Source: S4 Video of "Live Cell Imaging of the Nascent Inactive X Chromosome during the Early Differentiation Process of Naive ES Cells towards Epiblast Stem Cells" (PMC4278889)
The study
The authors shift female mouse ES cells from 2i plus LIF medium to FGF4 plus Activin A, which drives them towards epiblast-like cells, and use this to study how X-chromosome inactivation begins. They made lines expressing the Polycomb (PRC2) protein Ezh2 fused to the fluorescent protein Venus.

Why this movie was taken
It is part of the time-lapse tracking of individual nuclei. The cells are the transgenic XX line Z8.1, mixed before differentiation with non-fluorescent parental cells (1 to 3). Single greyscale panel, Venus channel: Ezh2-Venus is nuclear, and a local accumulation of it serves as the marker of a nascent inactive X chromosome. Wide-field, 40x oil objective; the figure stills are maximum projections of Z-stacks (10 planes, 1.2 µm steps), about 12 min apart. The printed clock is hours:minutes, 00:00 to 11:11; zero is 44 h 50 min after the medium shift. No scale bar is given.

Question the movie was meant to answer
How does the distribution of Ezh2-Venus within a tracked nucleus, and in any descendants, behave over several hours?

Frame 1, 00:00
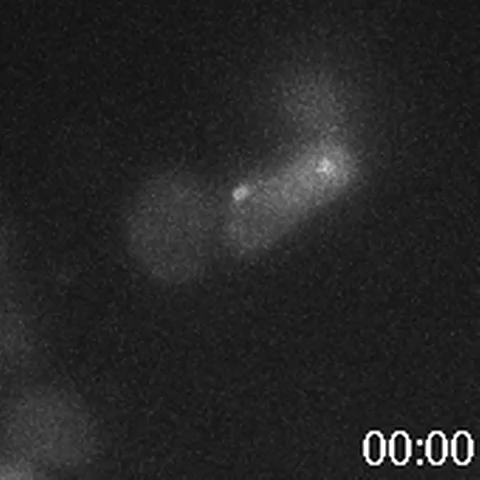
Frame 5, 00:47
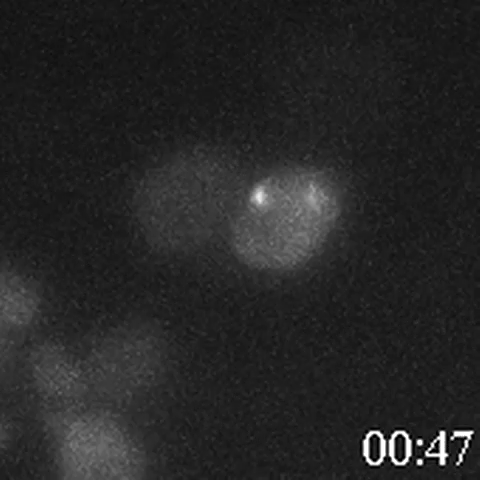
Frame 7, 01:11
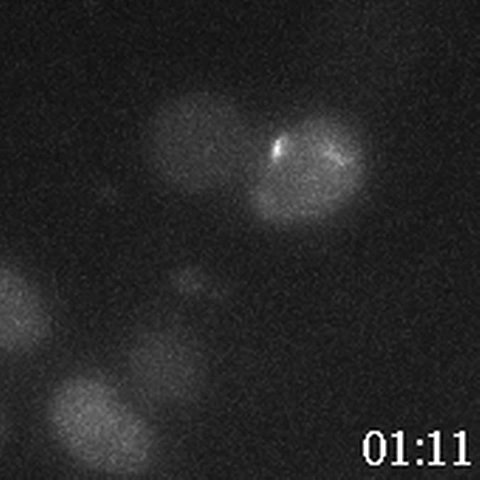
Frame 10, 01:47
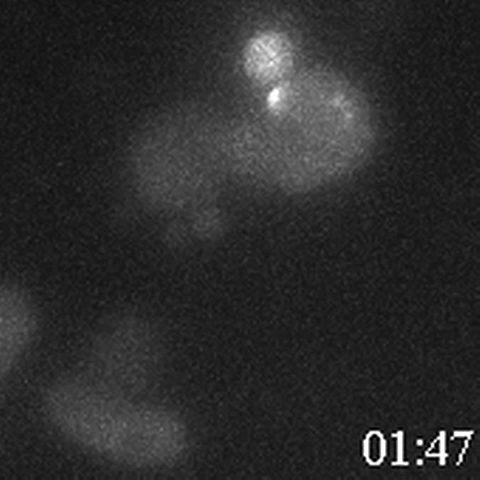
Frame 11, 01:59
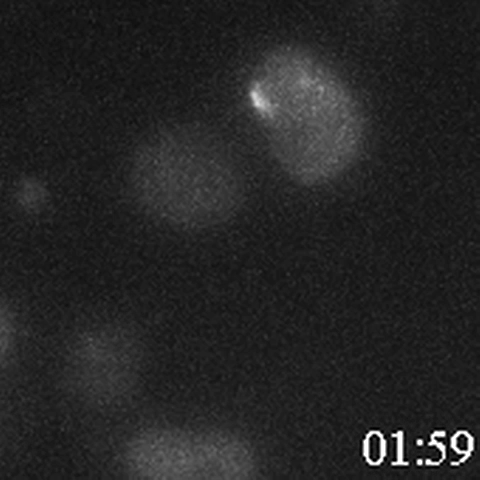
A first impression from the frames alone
Two Ezh2 territories probably become one within a single interphase. Two Ezh2-Venus clusters share one nuclear outline from 00:00. The second weakens and recovers several times, nearly vanishes at 03:47, returns at 04:11 (notes) and is not convincingly separate from 04:47 until mitosis. Inference: one of two Xist-coated X chromosomes stops recruiting PRC2 without passing through division, so a biallelic state may be corrected in a cell that is already about two days into differentiation. Loss of one mark in a tetraploid cell, or a cluster hidden by overlap, is still possible. The rising diffuse pool also lowers contrast.

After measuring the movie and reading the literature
One of two Polycomb spots fades before division
In one mouse stem-cell nucleus that starts with two bright Polycomb spots, probably marking its two X chromosomes, the weaker spot fades over four to five hours, without a division, until it can no longer be followed reliably, as the authors themselves reported.

Untested first: without raw Z-stacks, Xist or X-DNA labelling and ploidy for this cell, neither cause nor complete loss can be shown.

A female mouse ES cell about two days into differentiation can coat both X chromosomes with Xist, and Ezh2-Venus then marks two territories. The first reader saw two such marks become one within an interphase. In this one nucleus (1 of 1 tracked here) the weakening is real, and the authors made the movie to show it.

Against the local nucleoplasm the fading focus starts as bright as its partner (ratio 1.26 at 00:00), falls to 0.45 by 00:47, partly because the partner brightens, and stays at 0.3-0.5 from 01:11 to about 03:23. It is faint at 03:35 and 03:47, visible again at 04:11 and 04:23, and not reliably followed after 04:35. The cell divides near 06:35-06:59, and both daughters show one clear focus.

Several measurements weaken the details. At 03:47 the nucleus is cut by the image border and another nucleus overlaps it, so that dip and recovery should not be read as biology. The diffuse pool nearly doubles and the surviving focus loses contrast too. Small second peaks stand above background at 05:59 and 06:11 (30 and 36 against 14), so a weak remnant may persist. Added artificial spots of that weakness are often missed.

A positive control supports real weakening. In S5, one nucleus keeps two foci measurable by the same search in frames 10-28, including a second focus of 42-59 when its nuclear signal (128-143) exceeds that here. No clear interphase fade was seen in the five other movies, four of which were only sampled. Fusion is unlikely: the foci do not approach steadily and the survivor gains no signal.

That a biallelic inactivation was corrected is inference. Fig 2E shows every Ezh2-Venus focus on an Xist cloud (n = 60), but about a fifth of Xist clouds without one: a lost focus need not mean lost Xist. The authors leave reversal, Ezh2 plasticity and a tag effect open.

The paper reports the event in Fig 4A and counts three cases. Later work shows biallelic Xist resolving to monoallelic in populations between days 2 and 3. What remains new is a rough trace, the cropping problem and the single focus in both daughters. Low interest.

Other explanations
1) B persists nearly unchanged but is hidden by the rising nucleoplasm (about 15%). For: A loses relative contrast; weak blobs are missed by the injection test; second peaks in fr24, 31 and 32. Against: the S5 nucleus keeps a measurable second focus at a higher nuclear level; B falls before the pool rises much.
2) The territories come together or overlap in projection (about 7%). For: A is broad or elongated in fr24-26. Against: separation 50-81 px in fr4-23 without steady approach; A's integrated excess does not step up (21-41k in fr15-23, 7-40k after).
3) B leaves the imaged Z range or focus (about 3%). Raw stacks unavailable; authors report a plane check.
4) Extra X or tetraploid cell: would not by itself explain fading. Fig 1E, in lines gC1 and HP3-10, shows nearly all two-cloud cells with two Xic signals at 48 h, but a visible minority with 3 or 4 at 72 h. This cell is untested.
5) For the 03:47 vanishing and 04:11 return alone, cropping and overlap are about as likely as real change.

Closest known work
PMC4278889 (source, opened): nearest; same cell, same event, same proposed meaning with the same caveats. Left over: a rough intensity trace, the 03:47 cropping problem, and one clear focus in both daughters rather than the one named in the legend.
PMC8206119 (Pacini 2021, opened in passages): two Xist clouds in 49% of differentiating mouse ES cells at day 2, about 12% at day 3, about 5% at day 4, with biallelic silencing before the monoallelic state. Same: two-to-one resolution. Different: population snapshots of RNA, not PRC2 in one living nucleus. It cites Mutzel 2019 and Sousa 2018 (not opened).
PMC7926250 (opened in passages): live H3K27me3/H4K20me1 mintbodies with Xist and X labelling; no two-to-one loss in the passages read.
PMC6541438 (abstract only): Eed maternal-null embryos silence Xist stochastically from one X.

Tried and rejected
Whole-nucleus bleaching: the nuclear signal rises. Merging of foci: no approach, no step in A. A general premitotic loss of second foci: the S5 nucleus keeps both. Script failure in a check. B's integrated excess reads zero in fr18, 19, 20, 21 and 23 because of its 3-SD threshold, so peak excess was used. In S5 fr29-30 the peak search missed corner foci visible by eye and picked interior noise, so those two frames are not used; fr14 there has a third peak close to the second (31 against 37), and fr27 likewise (34 against 42).

